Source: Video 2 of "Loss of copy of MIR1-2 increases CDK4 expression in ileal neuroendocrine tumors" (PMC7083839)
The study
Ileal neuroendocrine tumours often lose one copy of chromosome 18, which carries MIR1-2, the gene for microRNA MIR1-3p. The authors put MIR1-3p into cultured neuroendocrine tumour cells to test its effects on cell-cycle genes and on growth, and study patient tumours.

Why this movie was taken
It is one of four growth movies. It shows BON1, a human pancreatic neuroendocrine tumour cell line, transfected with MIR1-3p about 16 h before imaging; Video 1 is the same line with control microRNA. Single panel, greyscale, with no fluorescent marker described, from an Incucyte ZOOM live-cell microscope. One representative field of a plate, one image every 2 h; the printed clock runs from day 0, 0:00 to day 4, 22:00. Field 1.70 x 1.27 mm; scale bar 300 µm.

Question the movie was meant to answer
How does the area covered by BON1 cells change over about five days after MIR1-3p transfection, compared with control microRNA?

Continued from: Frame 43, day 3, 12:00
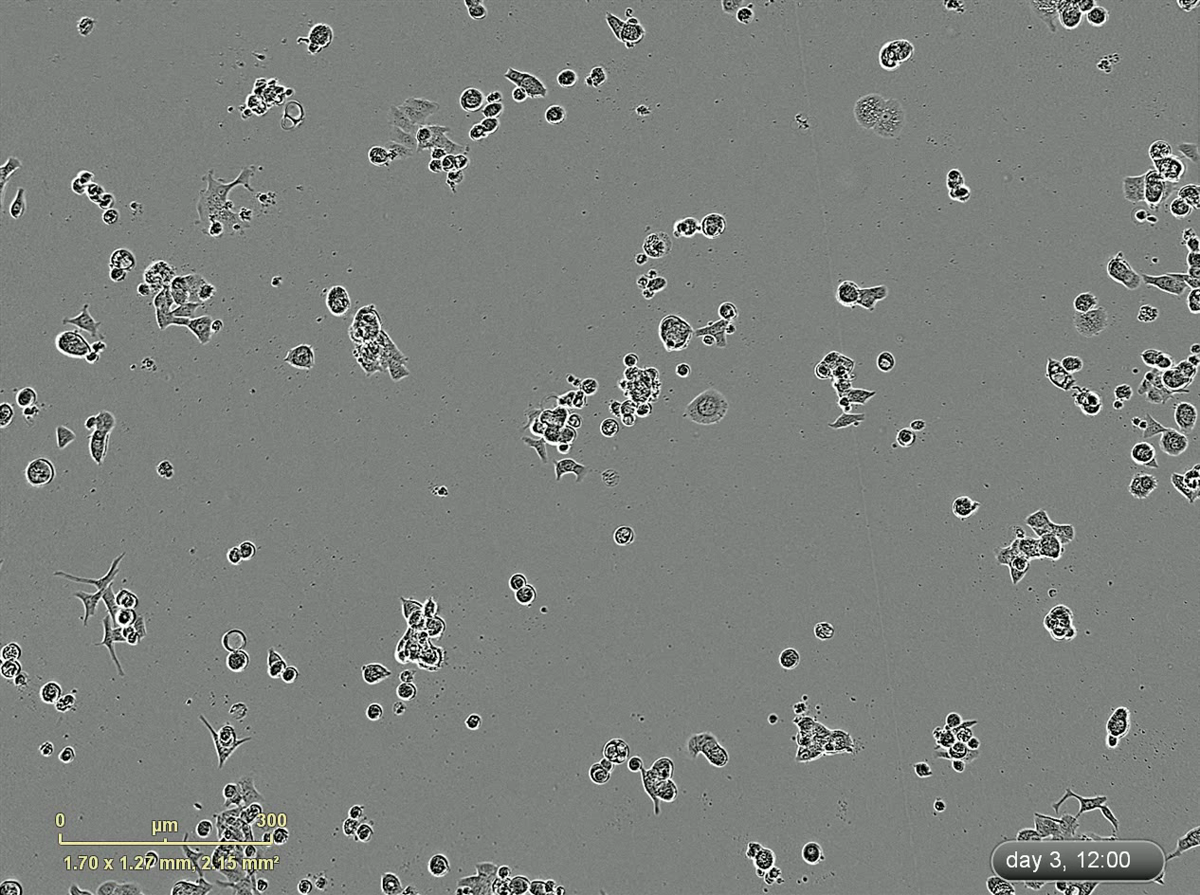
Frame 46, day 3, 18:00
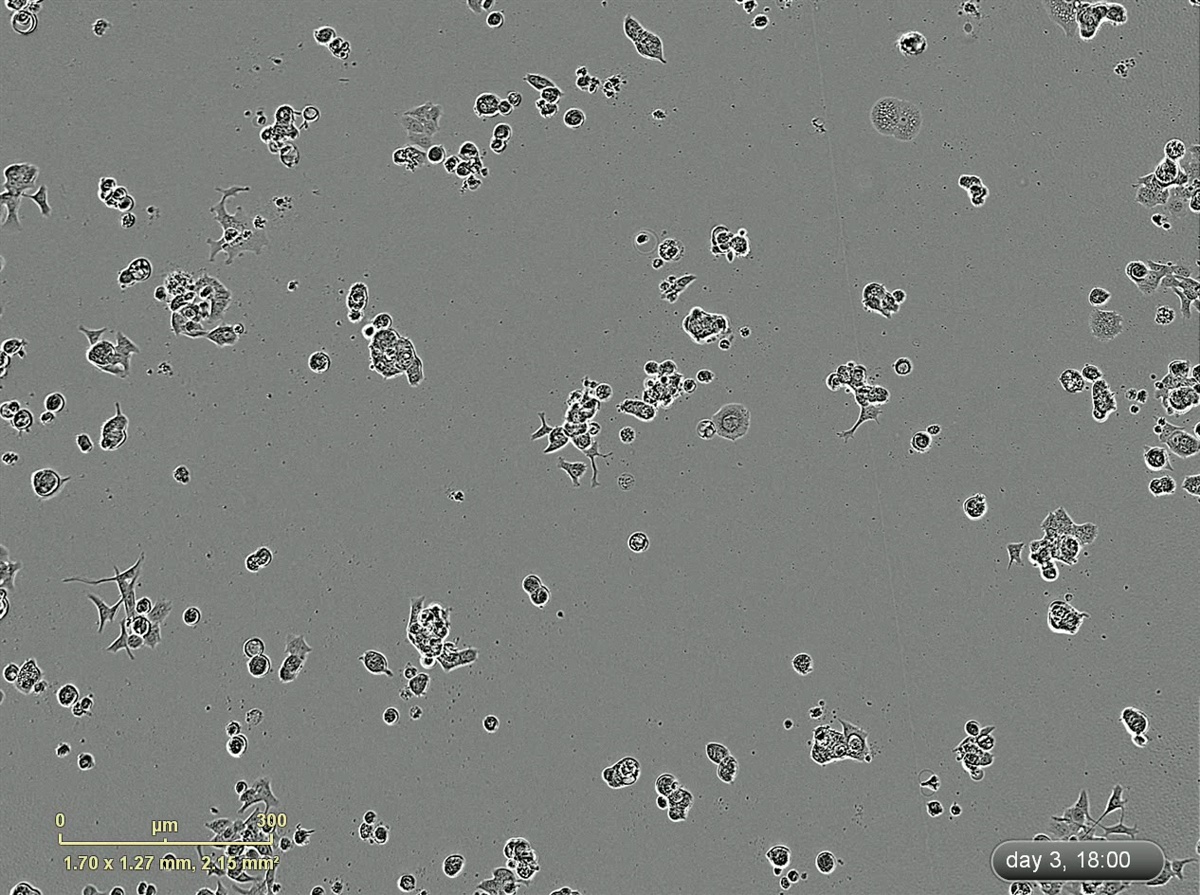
BON1 cells are still trading spread and rounded states, with cells leaving and rejoining islands and little net gain in coverage. Beside the small ring in the close-up, a compact pair sends out a broad flat patch by 14:00 and keeps it, and a clump nearby extends a flat cell from its base by 16:00. In the right part of the field, an angular cell stands apart from an island by 16:00. Actin-driven protrusion probably powers all three.

Other cells let go. A long-armed cell low on the left loses its processes by 14:00, leaving two touching bodies. A round cell was already sitting on it at 12:00, so the two bodies are most simply the retracted cell and that neighbour, not new daughters. A small triangular cell rounds by 14:00 to 16:00 but stays single, which argues against a normal division. The empty ring at the upper left is much smaller by 16:00, again consistent with swollen cells failing.

No birth is certain in these six hours.

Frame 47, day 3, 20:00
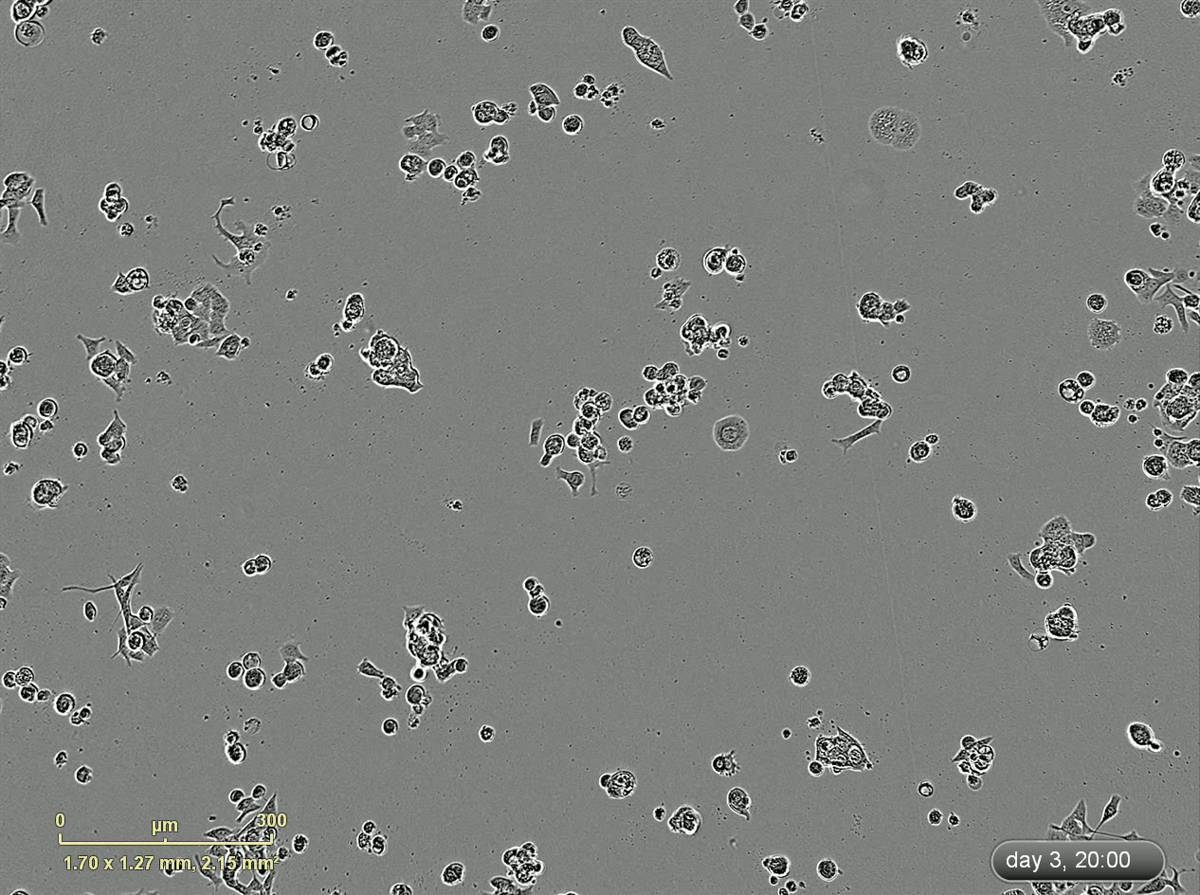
BON1 cells are again swapping grip for roundness, with little apparent change in coverage. In the close-up, the small angular cell that had stood apart from its island stretches into a curved spindle and touches the island's base by 20:00, so that separation was temporary. The island's flat cells exchange pointed corners for smooth lobes, suggesting a change in protrusion and edge tension. A branched cell under another cluster narrows to a spindle, while a spindle-shaped cell at the lower left becomes a detached oval, probably by losing adhesions.

Swelling also continues. A thin clear balloon holding collapsed contents appears beside the compact clump below the island, which fits failed volume control, though it may have drifted there. A neighbouring elongated clump shortens and leaves a small round body beside it; this could be retraction or rearrangement, so it is not a secure birth. The round cell touching a broad flat cell near the centre is gone, probably detached. The cells now cover about 14% of the surface; the control field, about 60% covered at this hour, has moved on to merging islands.

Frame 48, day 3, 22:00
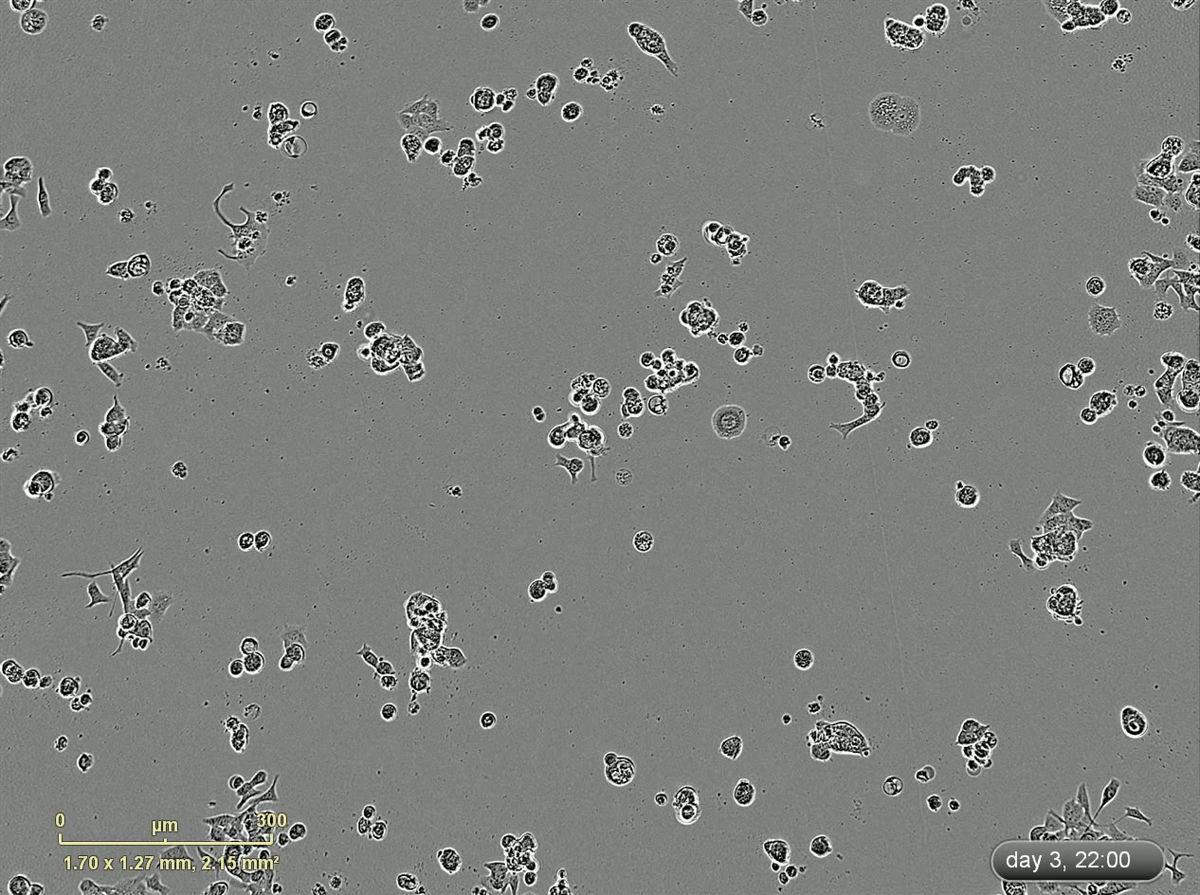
BON1 cells that had let go are gripping the plastic again, so part of the recent retraction was temporary. Beside the long-armed cell at lower left, the oval cell I called detached has put out pointed processes by 22:00; it had rounded but stayed alive. In the close-up, the island's smooth lobes return to sharp corners, probably as actin-driven protrusion resumes at adhesion sites. In the cluster above and to the left, compact cells form a chain leading into the spindle-shaped cell, which probably reflects pulling or rearrangement.

Death continues nearby. The thin balloon beside the compact clump is gone, and small bodies now fringe that clump, suggesting blebbing or fragmentation. One member of a small pair is reduced to a pale ghost, consistent with membrane failure. A touching doublet near the right edge now looks like a single spiky body, so it is no evidence of a birth. No division is clear and coverage changes little in these two hours.

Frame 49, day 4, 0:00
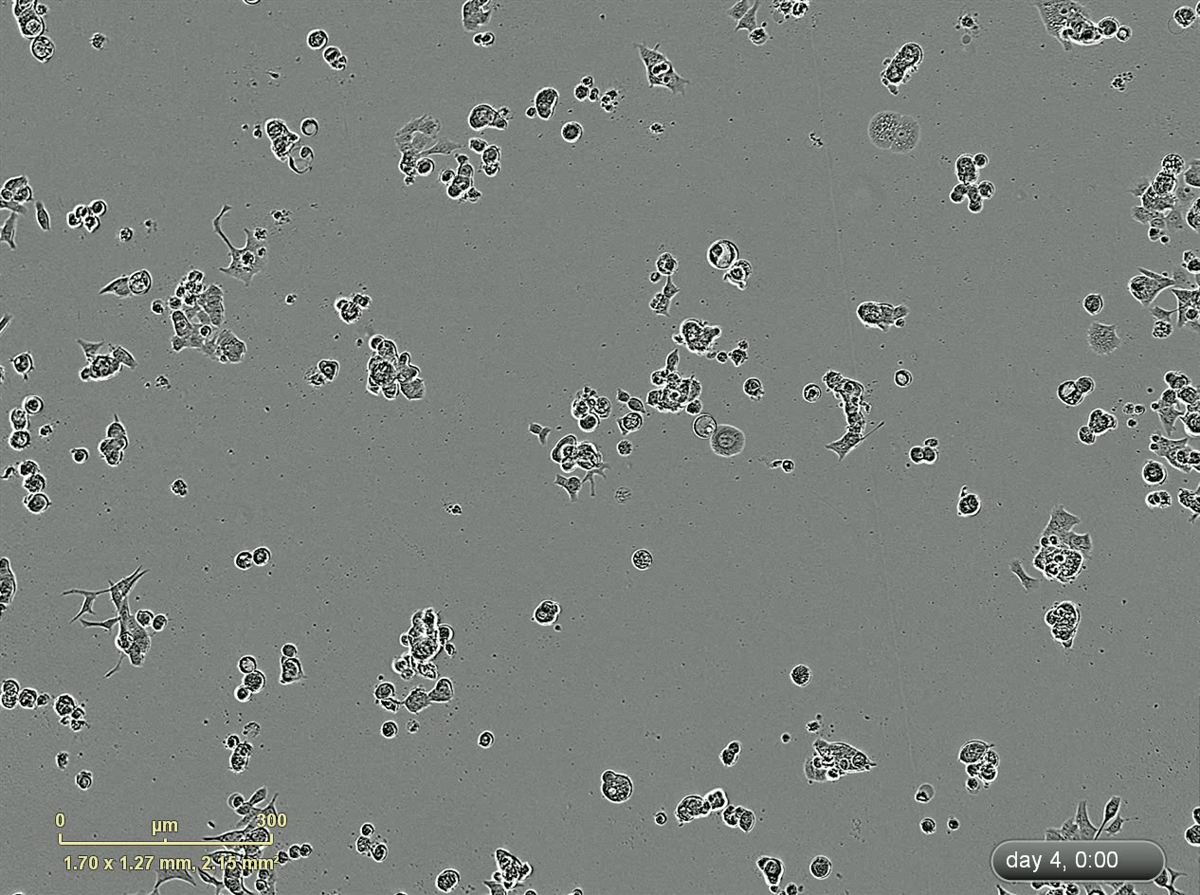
BON1 cells probably complete another division here, while neighbours spread and swollen cells fail. In the close-up, a compact round cell with a small companion becomes two similar touching bodies beside that same companion by day 4, 0:00. Equal halves replacing one cell fit a birth, so MIR1-3p has not closed the cycle in every cell; persistence of the pair would strengthen this. The doublet near the right edge that had looked like one spiky body is two-lobed again, so it alternates in appearance and should not be counted as a birth.

An elongated cell near the top flattens into a broad angular patch, and the spindle-shaped cell ending the curved chain extends a thin process, while a round cell separates from the chain's other end. Protrusion and weakened contacts probably drive these changes.

One member of a central cluster now balloons, whereas an upper-left balloon crumples into a crescent, consistent with failed volume control and membrane rupture. Coverage changes little.

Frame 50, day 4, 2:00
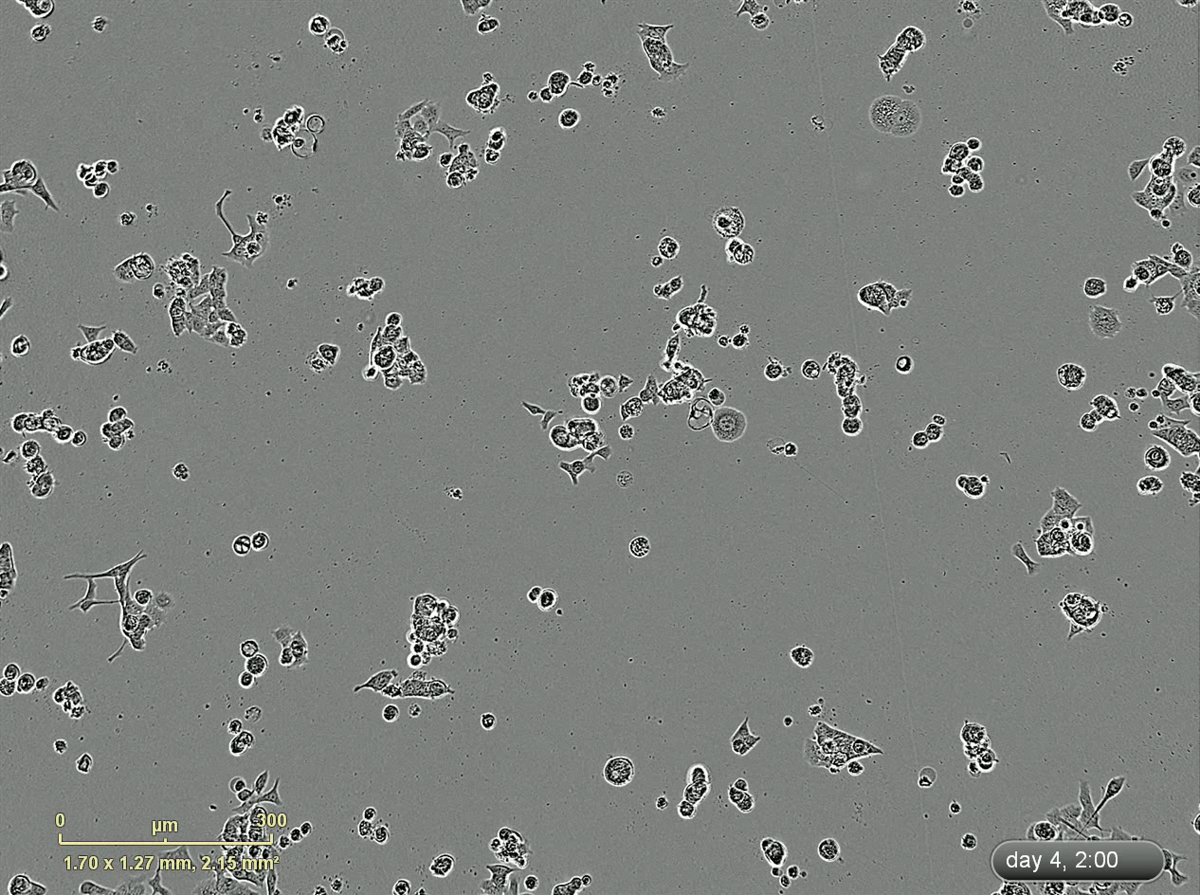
BON1 cells again pair rounding with spreading, and the birth proposed at 0:00 gains support. In the close-up, its two similar bodies are still touching beside the small companion at 2:00, as daughters would, though only two hours have passed.

The spindle-shaped cell ending the curved chain loses its process, and two round bodies now line up there. Rounding followed by division would explain this, but a chain neighbour could be one of them. A round cell above the island becomes lobed, which could equally be blebbing.

Spreading adds footprint elsewhere: a compact pair at the bottom centre becomes pointed and a nearby clump flattens into a triangular sheet, probably through actin-driven protrusion. The ballooned doublet in the close-up now looks like one granular round body, from overlap or collapse of the swollen member, so apparent cell counts also fall without certain loss. Coverage changes little; division continues in at least some MIR1-3p-transfected cells, but its rate needs the control.

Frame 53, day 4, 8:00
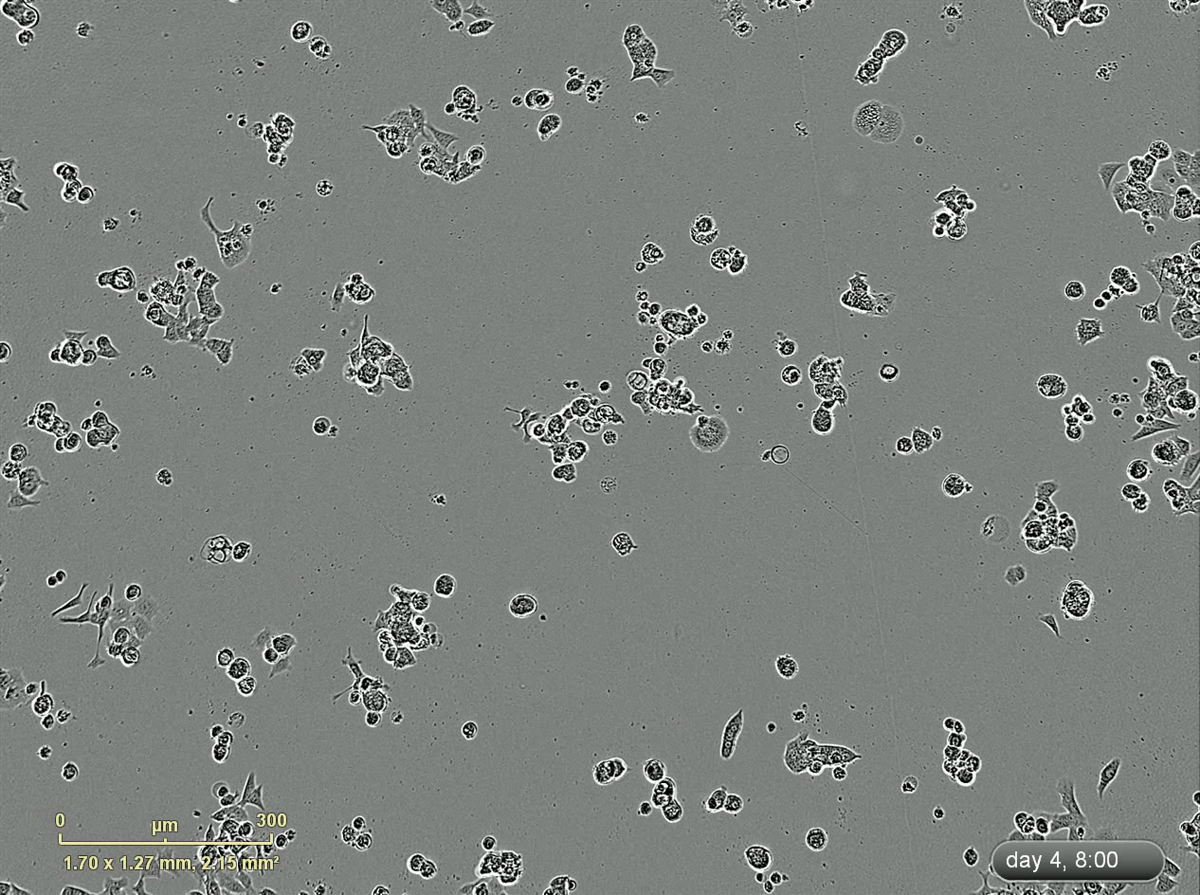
BON1 cells keep switching between spreading and rounding while swollen cells fail, yet one birth now becomes secure. In the close-up, the two similar bodies that formed at 0:00 stay two: one flattens by 4:00, and they are separate cells at 8:00, as respreading daughters would be. Other apparent pairs do not hold. Above the island, a two-lobed body with a small companion is one round cell from 4:00 to 8:00, and the two round bodies ending the chain become one by 6:00, so two lobes lasting two hours should not count as a birth.

The pointed pair near the lower centre stretches into a stable spindle-shaped outline by 4:00, probably two or more cells lying end to end, whereas the spindle below the island rounds by 8:00. Beside the lower clump, a triangular cell emerges and separates.

Balloons at the upper left and centre vanish by 6:00, consistent with rupture or detachment. A shrunken body in the close-up instead expands into a clear ring, probably late membrane failure, and one member of a left-hand pair becomes vacuolated. Division thus continues in some MIR1-3p-transfected cells, alongside steady loss.

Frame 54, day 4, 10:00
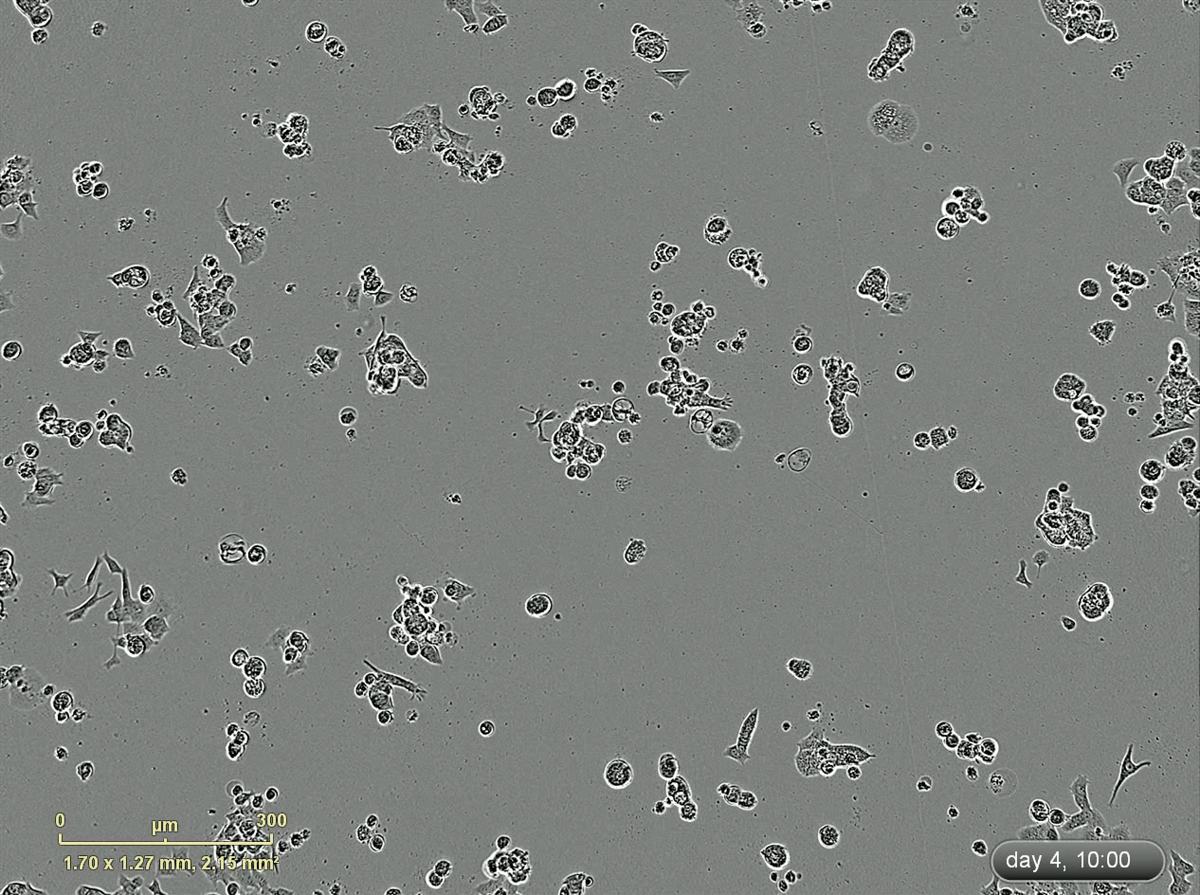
BON1 islands are pulling some neighbours tight while releasing others, and a probable division adds a cell. Below the island in the close-up, the flat cell that had rounded at 8:00 is replaced by two small flat cells at 10:00, one narrow-waisted and one with a thin tail. Rounding followed by two respread cells fits a division, and the triangular cell beside the lower clump is still in place, so it did not supply the second cell; one could still have come from the island. The island itself flattens into a broad, jagged-edged patch.

Near the top, an island gathers into a compact, smooth mass and leaves its flat triangular cell behind, which fits actomyosin contraction exceeding cell–cell adhesion. An elongated cell at lower right extends branched processes.

Swollen cells keep failing: the ring in the close-up enlarges and deforms, while the balloon beside the island disappears, by rupture or drift. A low central doublet becomes one round body, again warning against counting lobes as births.

